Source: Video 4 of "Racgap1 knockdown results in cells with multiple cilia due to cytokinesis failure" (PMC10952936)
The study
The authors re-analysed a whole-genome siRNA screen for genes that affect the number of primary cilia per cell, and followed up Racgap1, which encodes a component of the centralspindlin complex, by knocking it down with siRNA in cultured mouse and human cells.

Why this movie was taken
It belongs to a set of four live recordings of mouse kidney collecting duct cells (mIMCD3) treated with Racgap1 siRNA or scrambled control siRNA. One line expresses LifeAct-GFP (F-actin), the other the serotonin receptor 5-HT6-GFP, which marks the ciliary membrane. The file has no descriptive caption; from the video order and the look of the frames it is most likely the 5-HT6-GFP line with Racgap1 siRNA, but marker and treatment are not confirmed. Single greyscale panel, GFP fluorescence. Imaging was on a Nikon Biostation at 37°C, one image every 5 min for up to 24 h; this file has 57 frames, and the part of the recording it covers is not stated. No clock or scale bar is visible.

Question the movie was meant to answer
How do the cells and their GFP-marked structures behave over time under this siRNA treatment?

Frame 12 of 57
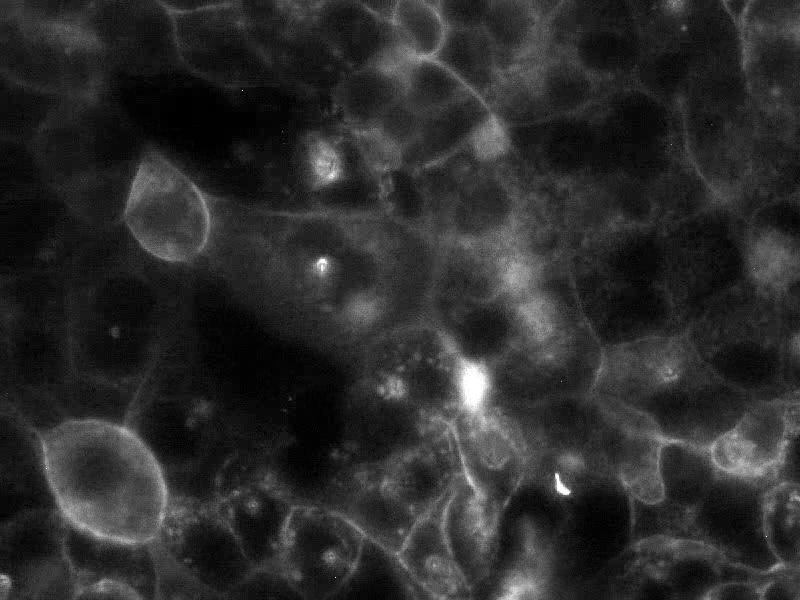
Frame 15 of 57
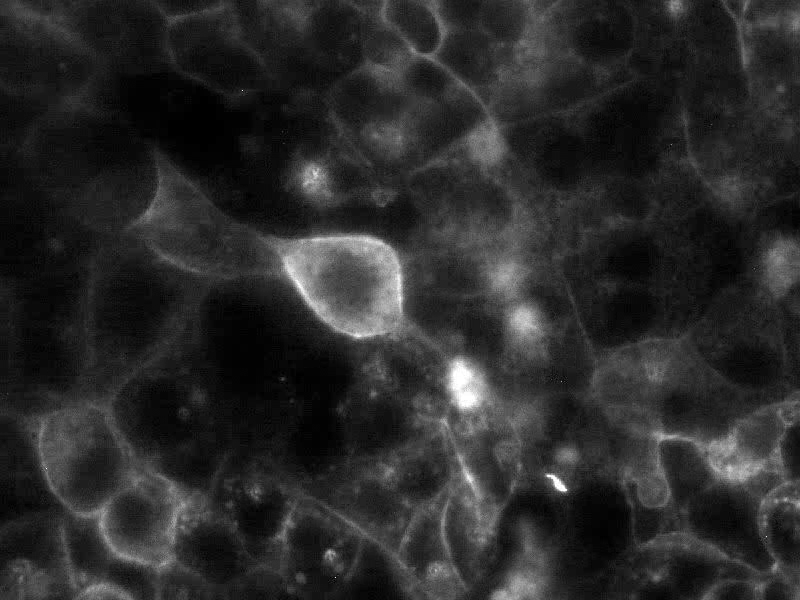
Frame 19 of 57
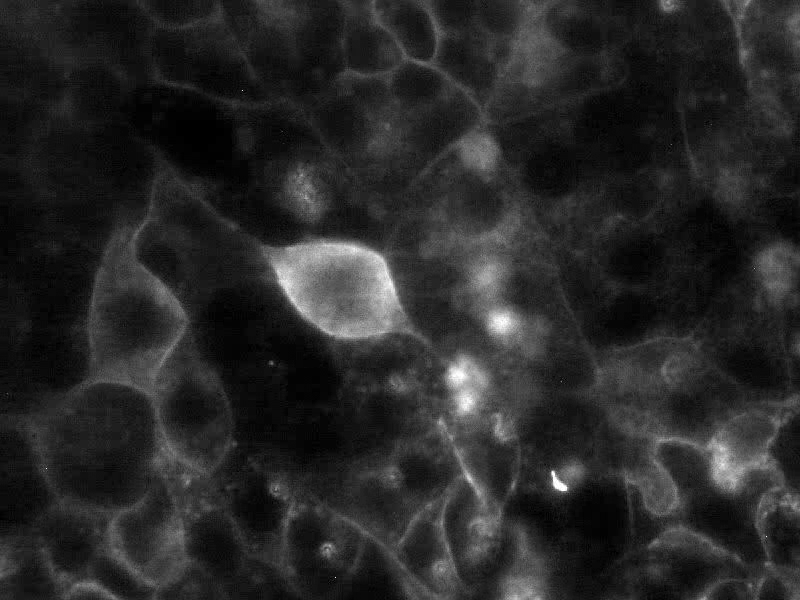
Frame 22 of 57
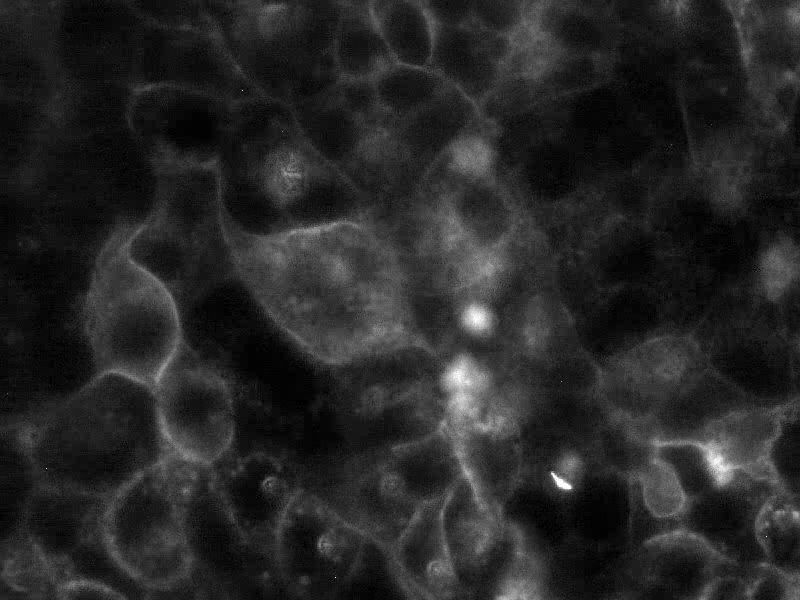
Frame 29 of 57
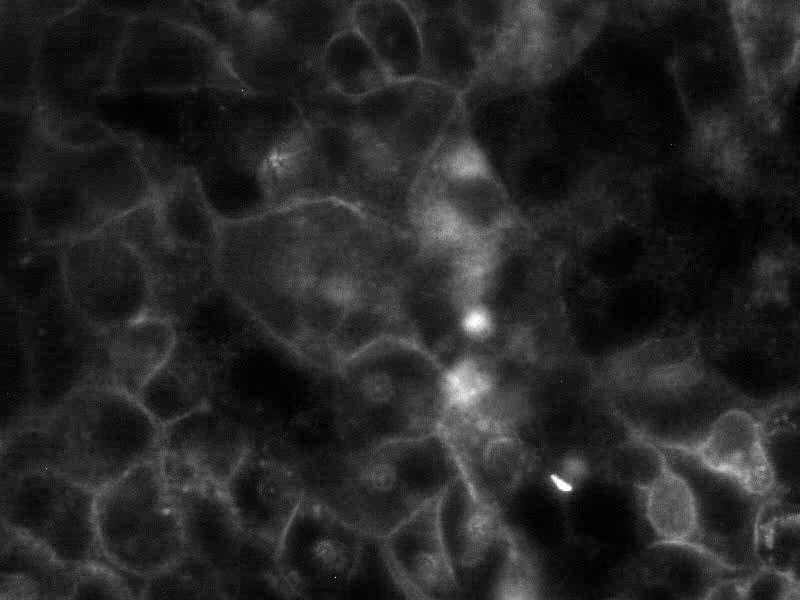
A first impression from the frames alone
One cell loses its single bright spot, contracts and respreads without a furrow, then acquires about four discrete puncta. Frames: the cell has one intense spot to frame 12, only a faint trace at frame 13, a contracted bright body at frames 15-20, a single respread outline from about frame 22, and fine puncta from about frames 31-34 that brighten to three or four by frames 37-57. Established: centralspindlin loss in other cells gives binucleate cells with extra centrosomes, and each mature mother centriole can build a cilium. Inference: this could be a live sequence from failed division to several cilia within one cell cycle exit. Endosome clusters, or a contraction without mitosis, remain possible. It is one cell with no nuclear or centriole marker, and marker and treatment are unconfirmed.

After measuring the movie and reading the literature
One cell rounds, stays whole, gains four spots
One large cell loses its single bright spot, rounds up, flattens again without visibly splitting, and about an hour later shows up to four small spots, and the authors already print this same cell in Figure 6b as a failed division followed by several cilia.

The tests that would establish the mechanism cannot be run: this file has no DNA, centriole or axoneme marker. The description is sound, for one cell.

A broad central cell carries one intense, partly saturated GFP spot through frame 12. At frame 13 it is almost gone, although a diffuse mass beside it remains in view. The cell is a rounded bright body in frames 15-20 and then spreads as a single outline. I see no furrow in any frame. My contour measure does not prove that: with matched thresholds it also misses, at frame 14, a furrow that is plain by eye in a lower-left neighbour. That neighbour does show that a furrow can be seen here; at 5 min sampling a brief one could be missed.

Puncta first exceed the background at about frame 31 and strengthen through frame 34. In frames 22-30 they are absent while nearby structures stay visible, which argues against a simple focus change. Four are resolved at frames 34, 35, 37, 51, 52 and 57; most frames in between resolve one to three as the spots touch. Four is a maximum.

Of three rounding cells followed in this file, two show no visible furrow and one divides. The second undivided cell, upper left, goes from one spot to two puncta. Only one of three reaches four. None of three other movies shows the sequence; only Video 3 carries a comparable marker by appearance, and one rounding region there ends as separately bordered cells. Automated grouping of spots did not separate Video 4 from Video 3, because groups of three or more appear in both. The movies therefore do not by themselves establish a knockdown effect.

The best explanation remains failed cytokinesis with several cilia forming on retained centrosomes. It is an inference for this cell, helped by fixed RPE-1 cells with CEP164 beneath extra cilia and by more multiciliated cells after knockdown. Centrosomal endosomes are not excluded.

The source paper has already published it. Figure 6b shows the same cell, labelled 5HT6-GFP and siRacgap1, with four arrowed cilia at 360 min. The text attributes four cilia to two failed divisions; the movie records one, and the starting spot may hide two cilia. The text describes ingression, citing another figure panel; this cell shows none. These are small, single-cell nuances. The finding is real and ordinary for this paper: its headline example.

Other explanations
(1) Endosomes or recycling vesicles gathered at the centrosome, about 0.10. For: round puncta next to a diffuse perinuclear mass. Against: never more than four, bright and lasting over 20 frames. Not excluded without Arl13b or acetylated tubulin. (2) Contraction without mitosis, about 0.05. Against: spot lost immediately before, and shape like that of a neighbour that furrows. No DNA marker to exclude it. (3) Focus change unveiling pre-existing puncta, or a very brief furrow missed between images, about 0.05. Against focus: mass and neighbouring structure stay sharp in frames 22-30 with no puncta. Side issue, not exclusive: the first, saturated spot may already be two unresolved cilia, about 0.5; this alters only the starting number.

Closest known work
Nearest: PMC10952936 (opened), the source, same cell and same reading; left as new is only the absence of a visible furrow in this cell and that one, not two, failed divisions is recorded. PMC5287111 (opened, passages): cytokinesis failure yields extra mature mother centrioles; the passages read do not follow cilia live. PMC3491994 (opened, passages): live cilium return after completed division, one daughter first. PMC4393111 (abstract only): cilium lost before and rebuilt after mitosis.

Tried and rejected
Spliced frames and drift as causes: rejected. Solidity as a furrow detector: rejected, it misses a visible furrow at frame 14 when thresholds are matched. Spot-cluster counting as a per-cell control: rejected. Without cell outlines, groups of three or more spots are 11 of 83 groups in Video 4 (frames 34-55, only 4 of the 11 from the focal cell) and 65 of 891 in Video 3, including bright clumps and elongated or saturated cilia, with repeated frames of the same cells; this does not show a specific difference. Spot flux before and after mitosis: unusable because of saturation and the diffuse mass; flux in frames 14-29 is cell body. A first segmentation merged the field and was discarded. Contour fails once the cell dims at frames 21-22. Nuclear counting from dark voids: suggestive only.

